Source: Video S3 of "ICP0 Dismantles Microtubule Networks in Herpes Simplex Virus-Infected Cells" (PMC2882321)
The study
The authors build herpes simplex virus 1 (HSV-1) strains that make GFP-tagged ICP0, a viral RING-finger E3 ubiquitin ligase, and film infected Vero cells to learn where the protein goes and what it does there.

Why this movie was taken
It tests the part played by the RING finger, for comparison with a movie of GFP-tagged ICP0 that keeps this domain. Vero cells were infected with HSV-1 0ΔRING (5 pfu per cell), whose GFP-tagged ICP0 lacks the RING-finger region. Cycloheximide blocked protein synthesis from 0.5 h before to 10 h after infection, then was removed so that viral proteins were made in synchrony; no drug was present afterwards. Green is GFP, so it shows only ICP0ΔRING; there is no nuclear or other marker. Single panel, live fluorescence microscopy at 37°C, one image every 30 s for 30 min, from 4.0 to 4.5 h after cycloheximide release. The field was chosen at 4.0 h for its GFP pattern in the cytoplasm. No clock or scale bar in the frames.

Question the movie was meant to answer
How is ICP0 without its RING finger distributed in infected cells, and does that distribution change over 30 min?

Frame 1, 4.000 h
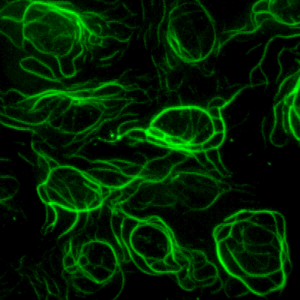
HSV-1 makes ICP0 as one of its first proteins. From other work, ICP0 enters the nucleus, uses its RING finger to recruit ubiquitin-conjugating enzymes and send host proteins such as PML to the proteasome, then accumulates in the cytoplasm. During the cycloheximide block, infected Vero cells stockpile immediate-early mRNA, so release starts a synchronous burst of translation. This virus's ICP0 has no RING finger, so the movie asks where the protein settles, and whether it stays there, when it cannot act as this ligase.

Four hours after release, ICP0ΔRING is concentrated along cytoplasmic filaments. Thick, curving cables encircle oval areas that are probably nuclei, and thinner strands run outward and sometimes branch or merge. Fine strands crossing the ovals probably lie above or below the nucleus. Diffuse GFP is weak and bright dots are few, so most of the detectable protein seems filament-bound, with little in the nuclei. Cells differ in brightness, probably reflecting how much protein each has made.

The long, wavy strands suggest coated, bundled microtubules; without a tubulin marker, vimentin cages or polymers of ICP0 itself remain possible. The filaments look continuous, but one frame cannot show whether they are stable.

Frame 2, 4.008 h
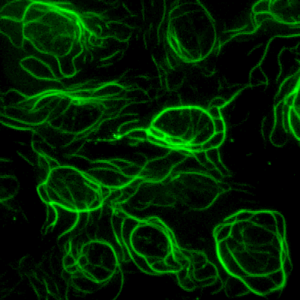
ICP0ΔRING's main filaments hold their positions over these 30 s: the thick perinuclear cables, and nearly all of the strands leaving them, keep their curves and junctions. Individual dynamic microtubules in other cells often grow or shrink by micrometres in this time, so if these are microtubules, the bundles are probably stabilized, perhaps by the ICP0ΔRING coating them. Vimentin, or a polymer of ICP0ΔRING itself, could be just as steady.

The exception is at the end of the process running from the brightly caged central cell. There a thin, beaded strand that ended in a slight hook now lies straighter and reaches further from the cell, while a separate bright dot has drawn closer to the bright tip. A loose filament end may be growing, sliding or bending into focus, and the dot could be a small ICP0ΔRING aggregate carried along or swept by it; one interval cannot tell which.

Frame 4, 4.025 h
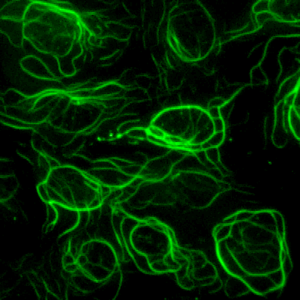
ICP0ΔRING's filament network stays in place for another minute, but the loose strand at the end of the central cell's process reverses. Its thin outer part, which had reached away from the cell, is shorter within 30 s and now ends in a bright bulb; that shorter form then holds for the next 30 s. The earlier extension was therefore not the start of sustained growth. The filament may have shrunk, buckled or coiled, gathering ICP0ΔRING at its end; a tilt out of focus could also shorten it but would less readily explain the bulb. A nearby dot separates from the bright junction and moves slightly outward, as if pulled along or carried, though it could also be drifting.

Elsewhere, cables around the nuclei keep their shape, while a few peripheral strands, such as those of the upper-right cell, bend slightly. Bundled cables thus seem mechanically steadier than isolated ends, and ICP0ΔRING shows no visible shift into the nuclei.

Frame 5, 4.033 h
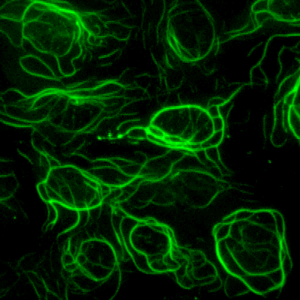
ICP0ΔRING stays on the same filament network, and the loose strand of the central cell's process keeps its shortened form. Its bright end bulb has barely moved in 30 s, and the thin stretch behind it lies slightly straighter. The retraction has therefore paused, with neither regrowth nor continued loss. A filament that had simply tilted out of focus could look the same, but the persistent bulb fits better with ICP0ΔRING gathered at a coiled or collapsed end.

The dot beside this strand now looks dimmer and drawn out into two lobes, close to where it was, so its outward movement has not continued. That weakens the case for steady transport and favors a small aggregate jiggling near, or loosely tethered to, the strand. The perinuclear cables hold their paths while thin outer strands flex slightly, and the oval, probably nuclear areas gain no visible diffuse ICP0ΔRING.

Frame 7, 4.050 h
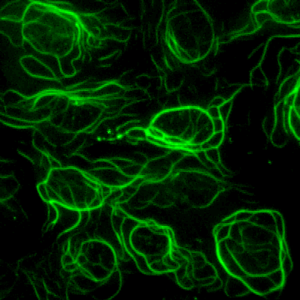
ICP0ΔRING stays on the same filament network for another minute, but two of its perinuclear cables begin to lose their rounded outline. In the caged lower-left cell, the domed upper cable sinks slightly to a nearly flat top, and in a smaller cage near the lower edge a curved shoulder becomes more angular. Both cables stay continuous, so they are being bent, perhaps by cytoskeletal forces or by a nucleus changing shape, and are not coming apart. The other cables keep their curves and crossings, and the probable nuclear areas gain no visible diffuse protein. This fits a pool held on stable but flexible bundles, although protein could still exchange on and off them without changing the pattern.

The loose strand of the central cell's process neither regrows nor shortens. Its end bulb stays put, while the stretch behind it looks thinner and more beaded, perhaps because its ICP0ΔRING coat is uneven or parts of it leave focus. The neighbouring dot becomes compact and separates sideways from the strand in the first 30 s, then barely moves. Moving off the strand rather than along it argues further against transport on that filament, and fits a small aggregate that is loosely tethered or diffusing.

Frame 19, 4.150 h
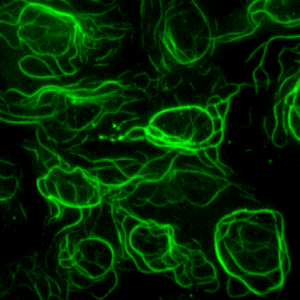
ICP0ΔRING's cytoplasmic network bends and rearranges locally over these six minutes while the filaments remain the main site of the protein. In the caged lower-left cell, the flattened upper perinuclear cable folds inward into a notch within the first three minutes, and the notch then deepens and sharpens. Strands above it shift toward the notch, so the cable may be buckling under compression, or following an indenting nucleus; without a nuclear marker these cannot be separated. The cable stays continuous, as expected of a flexible bundle.

At the central cell's process, the bulb stays near its old position while its link to the cell breaks into separate beads, suggesting a fragmenting filament or uneven coat. The neighbouring dot wanders further from the strand in the first three minutes, lingers there, then jumps in the last 30 s to the tip of a short strand nearby, perhaps captured there or by chance.

Diffuse ICP0ΔRING rises slightly in most cells, in the cytoplasm and over the probable nuclear ovals alike, while the filaments keep their brightness. Continued synthesis is the likeliest source. A rise over an oval could come from cytoplasm above or below the nucleus, so it does not show nuclear import.

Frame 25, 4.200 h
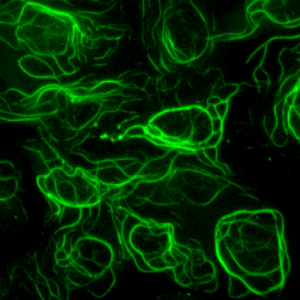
ICP0ΔRING remains on its cytoplasmic filaments over these three minutes, while its small aggregates prove mobile. The dot that had reached the tip of the short strand near the central cell's process backs away from it within the first 30 s, appears beside the bulb at the end of the beaded strand 30 s later, and stays there as a closely paired lobe. The strand-tip capture I suggested was therefore brief. A jump across a gap, with no strand visibly linking the two sites, fits diffusion or cytoplasmic drift followed by sticking better than transport along a labelled filament. The two bodies may be adhering or fusing through ICP0ΔRING self-association, though they could simply lie close together.

In the caged lower-left cell, the buckled cable's notch deepens and tightens without breaking, and the strand leading toward it straightens, so pushing or pulling through connected filaments is plausible. Other perinuclear cables keep their overall paths, and the probable nuclear areas show no clear gain in diffuse protein.

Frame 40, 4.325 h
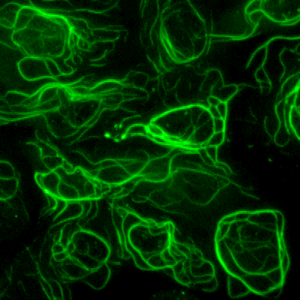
ICP0ΔRING stays on continuous cytoplasmic bundles while the cells reshape those bundles over these 7.5 min, and a diffuse pool builds up beside them. The diffuse signal rises by about half just below the central cell and more modestly in other cells, over the probable nuclear ovals as well as the cytoplasm, while the filaments do not dim. New synthesis outpacing filament binding would do this; a pure transfer off the filaments would not.

In the caged lower-left cell, the rounded lower cable flattens into a nearly straight line, largely by 5 min, and the strands crossing the oval become more bowed. The upper notch stops deepening and becomes shallower, so the buckling is partly reversible. The round cage below shifts toward this cell with its loops intact, showing that whole networks can move.

At the central cell's process, the paired lobes become one rounded bulb whose GFP roughly equals the sum of the earlier bulb and dot, as expected if the aggregates fused. Another dot leaves the end of a neighbouring cell's strand, approaches the short strand's tip and lies beside it in the last 30 s.

Small puncta over the central oval, faint before, become clearer. At the lower edge, a cage-free cell shows a dim oval with bright puncta, probably a nucleus holding ICP0ΔRING in foci.

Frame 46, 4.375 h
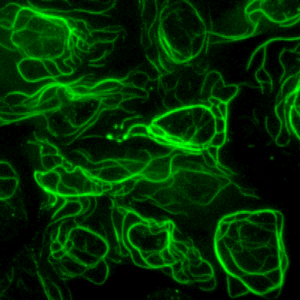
ICP0ΔRING remains on continuous cytoplasmic bundles, and over these three minutes the lower-left cell's cage is compressed further rather than rebuilt. Its lower cable, already nearly straight, moves gradually toward the upper cable, narrowing the cage, while the strands hanging beneath it curve more tightly. The round cage below keeps moving the same way with its loops intact. This shared direction favors slow movement of the cells or a force passed between them over local filament assembly, and any nuclei inside would have to shift or deform with the cages. The upper notch neither disappears nor deepens clearly.

Near the central cell's process, the dot at the short strand's tip stays beside it, merging with it in the image and separating again several times, and ends slightly apart. That looks like weak, repeated contact, without stable fusion. The nearby bulb stays single and round, which strengthens the case for fusion there.

Most probable nuclear areas show little gain in diffuse protein. The exception is the dim cell below the central one, whose oval brightens along with nearby cytoplasm, so the added protein may lie above or below the nucleus.

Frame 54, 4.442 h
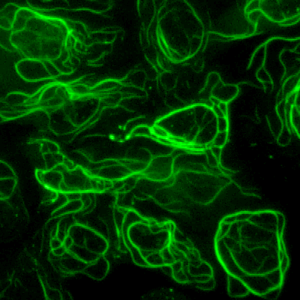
ICP0ΔRING stays on the same cytoplasmic bundles over these four minutes, while slow movement of the cells still carries the cages along. In the lower-left cell, the lower cable creeps a little further toward the upper one, and the round cage below follows with its loops intact. Both shifts are smaller than before, so the compression seems to be slowing. The upper notch persists. Meanwhile, the oval cage at the top shifts slightly as a whole, which fits displacement of cells or nuclei better than filament assembly.

Near the central cell's process, the small aggregate first moves away from the short strand's tip, then returns over about two minutes and ends almost touching it. Remaining close without fusing suggests confinement or a loose tether, perhaps an unseen one. The nearby bulb remains a single body.

The puncta over the central and upper-right ovals persist, but their depth is unknown, and diffuse ICP0ΔRING shows no clear rise there.

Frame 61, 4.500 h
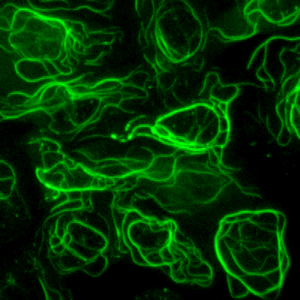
ICP0ΔRING ends the half hour still mainly on continuous cytoplasmic bundles. Diffuse protein changes little in this last interval, but since the start it has risen in the cytoplasm and over the probable nuclear ovals alike, so the movie shows more protein without a selective move into the nucleus. The bundles still bend: in the last minute, the strand running from the upper-right cell to the neighbouring cage kinks from a gentle curve into an S, its end beside that cage arching up, as a slackened or compressed flexible cable would. The lower-left cage and the round cage beneath it creep further in their shared direction, still slowly, while the central cage and its bulb shift slightly together.

Near the central cell's process, the small aggregate touches the short strand's tip again and by about 2 min is no longer separate, leaving an elongated tip to the end. It has probably stuck there, though overlap remains possible.

Without its RING finger, ICP0 thus persists on filaments that move but do not dismantle. In the same study's other movies, RING-bearing ICP0 loses its linear structures, and nocodazole breaks ICP0ΔRING bundles into beads in several cells. Both support microtubules bundled by ICP0ΔRING, though no tubulin marker confirms it here.

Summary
HSV-1 ICP0 normally acts as a ubiquitin ligase through its RING finger. Here, infected Vero cells made ICP0ΔRING from about four hours before filming, and at 4.000 h it already coated or formed thick cables caging probable nuclei, with thinner strands running outward. That network persisted to 4.500 h but was not rigid. The loose strand at the central cell's process extended by 4.008 h, retracted by 4.025 h and later beaded, while its end bulb gained a small aggregate at about 4.17 h, probably by fusion, since the merged body carries about the summed GFP. The lower-left cage's upper cable flattened by 4.050 h, was notched by 4.100 h and buckled most deeply at about 4.2 to 4.28 h; its lower cable then straightened and moved toward the upper one, slowing after 4.375 h. In the kymograph, a bundle in the cell above drifts steadily until about 4.3 h and then nearly stops, remaining continuous. Such bending and drifting fits flexible bundles moved by cell forces or changing nuclear shape. Diffuse ICP0ΔRING rose throughout, mostly before about 4.33 h, without dimming of the filaments, as continued synthesis would produce. Microtubules bundled by ICP0ΔRING are my preferred reading: the study's nocodazole movie shows such bundles breaking into beads in several cells, and ICP0 has been reported to destabilize and unbundle microtubules in Vero cells (PMC5850386). No marker identifies the filaments here.

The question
In this field, ICP0 without its RING finger lies mainly along continuous cytoplasmic filaments, with few puncta and weak signal over the nuclear areas. That distribution does not change in kind over 30 min: 4.000, 4.150, 4.375 and 4.500 h all show cages and strands, though their shapes change. Diffuse GFP rises steadily in the cytoplasm and over the ovals alike, without replacing the filaments or showing a selective nuclear shift. In the comparison movie of ICP0 that keeps its RING finger, the few linear structures disperse within about the first third of the recording, leaving diffuse protein and globular bodies, so the persistence seen here fits a RING-dependent loss of the filaments. The answer is clear for these cells but only partial in general: the field was chosen for its cytoplasmic pattern, a cage-free cell at the lower edge shows puncta in a probable nucleus, other work describes RING-finger mutants as mainly nuclear (PMC2861674), there is no nuclear marker, and 4.0 to 4.5 h cannot show how the filaments arose.

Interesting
1. The bundles form hoops and closed-looking loops, with no obvious radial focus. If they are microtubules, they may have lost centrosomal organization. The shape is clear, the cause a guess. In the nocodazole movie some cells' bundles bead while others last to its end, so stability may vary with bundle thickness or ICP0ΔRING dose. Staining tubulin, acetylated tubulin, vimentin and γ-tubulin in the same cells, with cold treatment, would test identity and stability.

2. The lower-left cage narrows to about 60% of its starting height while the round cage below moves the same way (mostly 4.150–4.500 h), suggesting nuclear deformation or cell movement transmitted through bundles. The movement is certain, the mechanism is not. Filming a DNA or lamin marker and a membrane marker, with and without myosin inhibition, could separate these.

3. Diffuse GFP rises from the first minutes, clearest below the central cell and beside the upper-right cell, while filament brightness holds and cell-free areas stay dark. Continued synthesis exceeding filament binding explains this best; release from filaments or changes in focus could add to it. I am fairly sure of the rise and only moderately sure of the cause. Calibrated z-stacks, re-adding cycloheximide, and photobleaching would distinguish synthesis, release and exchange.

